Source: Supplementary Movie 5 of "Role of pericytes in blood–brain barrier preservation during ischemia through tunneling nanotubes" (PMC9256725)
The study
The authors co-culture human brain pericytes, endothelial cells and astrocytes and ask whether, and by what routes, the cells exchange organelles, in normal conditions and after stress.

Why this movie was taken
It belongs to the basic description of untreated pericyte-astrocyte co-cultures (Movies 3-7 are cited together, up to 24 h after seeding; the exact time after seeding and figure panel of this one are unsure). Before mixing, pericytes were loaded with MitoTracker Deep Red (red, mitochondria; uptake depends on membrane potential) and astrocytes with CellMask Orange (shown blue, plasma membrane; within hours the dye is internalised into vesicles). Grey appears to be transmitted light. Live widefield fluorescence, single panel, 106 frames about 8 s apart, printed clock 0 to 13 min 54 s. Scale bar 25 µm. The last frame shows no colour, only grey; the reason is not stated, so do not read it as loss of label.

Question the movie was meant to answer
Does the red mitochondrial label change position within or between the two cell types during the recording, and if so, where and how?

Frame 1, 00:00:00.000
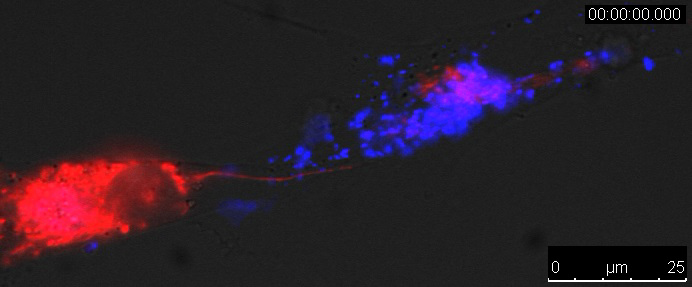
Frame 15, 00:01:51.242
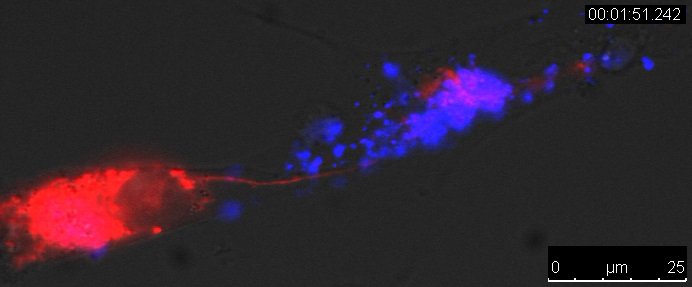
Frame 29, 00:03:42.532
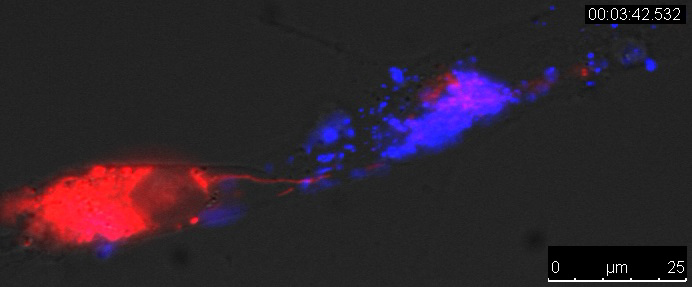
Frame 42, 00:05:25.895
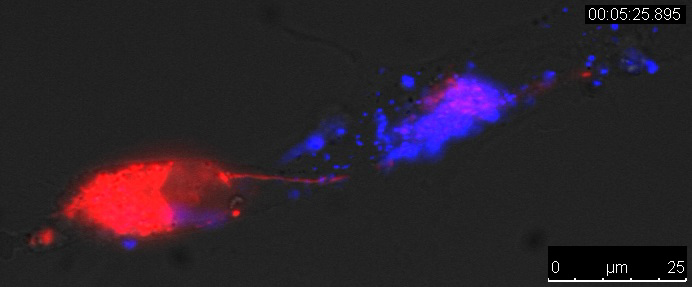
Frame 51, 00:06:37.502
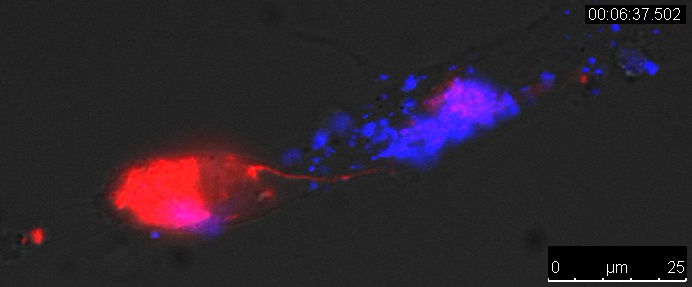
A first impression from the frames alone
Two separate CellMask bodies converge and form a cap at the pericyte's rear. Seen: the broad patch starts ahead of the pericyte's nucleus and shifts rearward on the dish by very roughly 10 µm by about 8:45, while the cell advances. The small spot moves forward with the cell, but more slowly than it, by more than 10 µm. They meet around 7:10-7:56 and then stay together at the rear margin, even after the cell stops. This refines the notes, which had the patch mostly holding its place: material simply stuck to the dish should not move rearward or stay with the cell afterwards. Known: cross-linked surface material on migrating cells is swept rearward by actin flow and capped. Inference: the pericyte may be capping astrocyte-derived membrane, an uptake or clearance route in the opposite direction to mitochondrial donation. A strip of astrocyte process or free dye beneath the cell, plus focus change, could look similar.

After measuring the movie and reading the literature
Dye-labelled material gathers at a moving pericyte's rear
In one filmed pericyte, a blurred patch of a dye loaded into neighbouring astrocytes slips back about 9 µm and then stays almost still on the dish while the cell pulls its tail past it, so it ends up at the cell's rear; whether the cell caps it or swallows it cannot be told.

What would decide the reader's idea, capping and uptake by the pericyte, cannot be tested here: there is one widefield plane, no actin label or block, and no dye-only control. What follows is one event in one pericyte.

A MitoTracker-filled pericyte first creeps towards an astrocyte, then lets go at its rear, leaves a red fragment behind and rounds up. Two CellMask bodies at its lower margin meet and form a cap. They and their meeting are real; stage drift and bleed-through are excluded.

The broad patch does move about 9 µm rearward on the dish, whichever threshold is used. But it does so in two episodes with 20 nearly still frames between, and it is finished by frame 43. In frames 44-58 the patch moves 0.4 µm while the cell moves 9.3 µm. So the rear of the cell mostly comes to the patch. The small spot keeps within 2.4 µm of the red outline and speeds up with the retracting rear (r = 0.95, but not sharply timed), although at only about half its speed.

Several measurements do not fit this reading. Loosely held material does not explain the 9 µm slip. After the cell stops, the patch creeps 2.2 µm forward while the cell stays, which also weakens the claim that it stays with the cell. The blue light grows about 2.5-fold as the cell rounds while a blue rosette over the rear body fades, so height change or merging may contribute. The patch is clearly out of focus, and an astrocyte process above or below remains possible.

The cap itself was seen in 0 of 5 other files. In one of them, Movie 3, a single CellMask ball passes from above the nucleus to the tail with small dish movement while the cell moves away. The other four were only sampled.

Fig. 1A3 shows that Movie 3 ball without comment. Figs 4 and 5 do not show the event. Suppl. Fig. 2B has a round CellMask-coloured body in an astrocyte culture without pericytes, which favours debris as a source. The passages read do not mention CellMask on pericytes.

The nearest opened paper describes membrane, and beads, staying put on the dish as amoebae advance, with beads ending at the rear. Fibroblast beads move rearward with actin at a similar order of speed to the second episode, which is no test of mechanism. CellMask labels any lipid. The finding is therefore an ordinary kind of event, newly seen in one pericyte.

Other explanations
1. Actin-driven sweeping and capping on the pericyte surface (about 20%). For: rearward dish motion; second episode of similar order to beads on fibroblasts (46.6 nm/s, about 2.8 µm/min). Against: almost no motion for 20 frames, a 2 µm step in 8 s, stop at frame 43, later forward creep. No actin or z data.
2. A thin astrocyte process or its vesicles under or over the pericyte (about 20%). For: the patch is within the sheet narrowing towards the astrocyte, soft and shape-changing; its late forward creep is independent of the cell. Against: no continuous blue link to the astrocyte seen after frame 43.
3. Focus or height change alone (about 5%), probably a contributor: the 2.5-fold brightening coincides with rounding and the rosette fades as the patch brightens. The shift in frames 36-43 may partly be a second body coming into view. It cannot move the spot 13 µm.
4. Stage drift and red bleed-through: excluded.

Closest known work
Nearest opened: PMC5636814 (passages). In migrating Dictyostelium, bleached membrane and, in earlier work it cites, dorsal beads do not move relative to the substratum, and beads accumulate at the rear. Same: nearly dish-fixed material ends at the rear. Differs and left as new: one human pericyte, CellMask material, a prior 9 µm rearward slip; surface unknown.
PMC5299216 (opened, passages): beads on fibroblast lamellipodia move rearward with actin at 46.6 nm/s; continuous and inhibitor-tested, unlike here.
PMC5699187 (opened, passages): lipophilic dyes including CellMask are incorporated into any lipid structure and confound uptake claims.
PMC7956485 (abstract only): trogocytosis between non-immune cells. PMC13578765 (abstract only): bidirectional mitochondrial transfer, glioblastoma and astrocytes. Neither abstract describes this event.
PMC9256725 (source, opened): passages read treat mitochondrial donation to astrocytes.

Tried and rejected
Stage drift. Bleed-through. Threshold dependence of the shift. Rigid attachment of the spot to the rear edge: its speed is about half. Exact dish-fixation of the patch to the end: it creeps 2.2 µm forward in frames 85-105. Second faint blue body as a steady-flow control: at x 225-237 to about frame 25, then fades; too weak to decide. Automatic nuclear edge in Movie 3 failed. Rosette-to-cap transfer: timing fits, height change fits too.

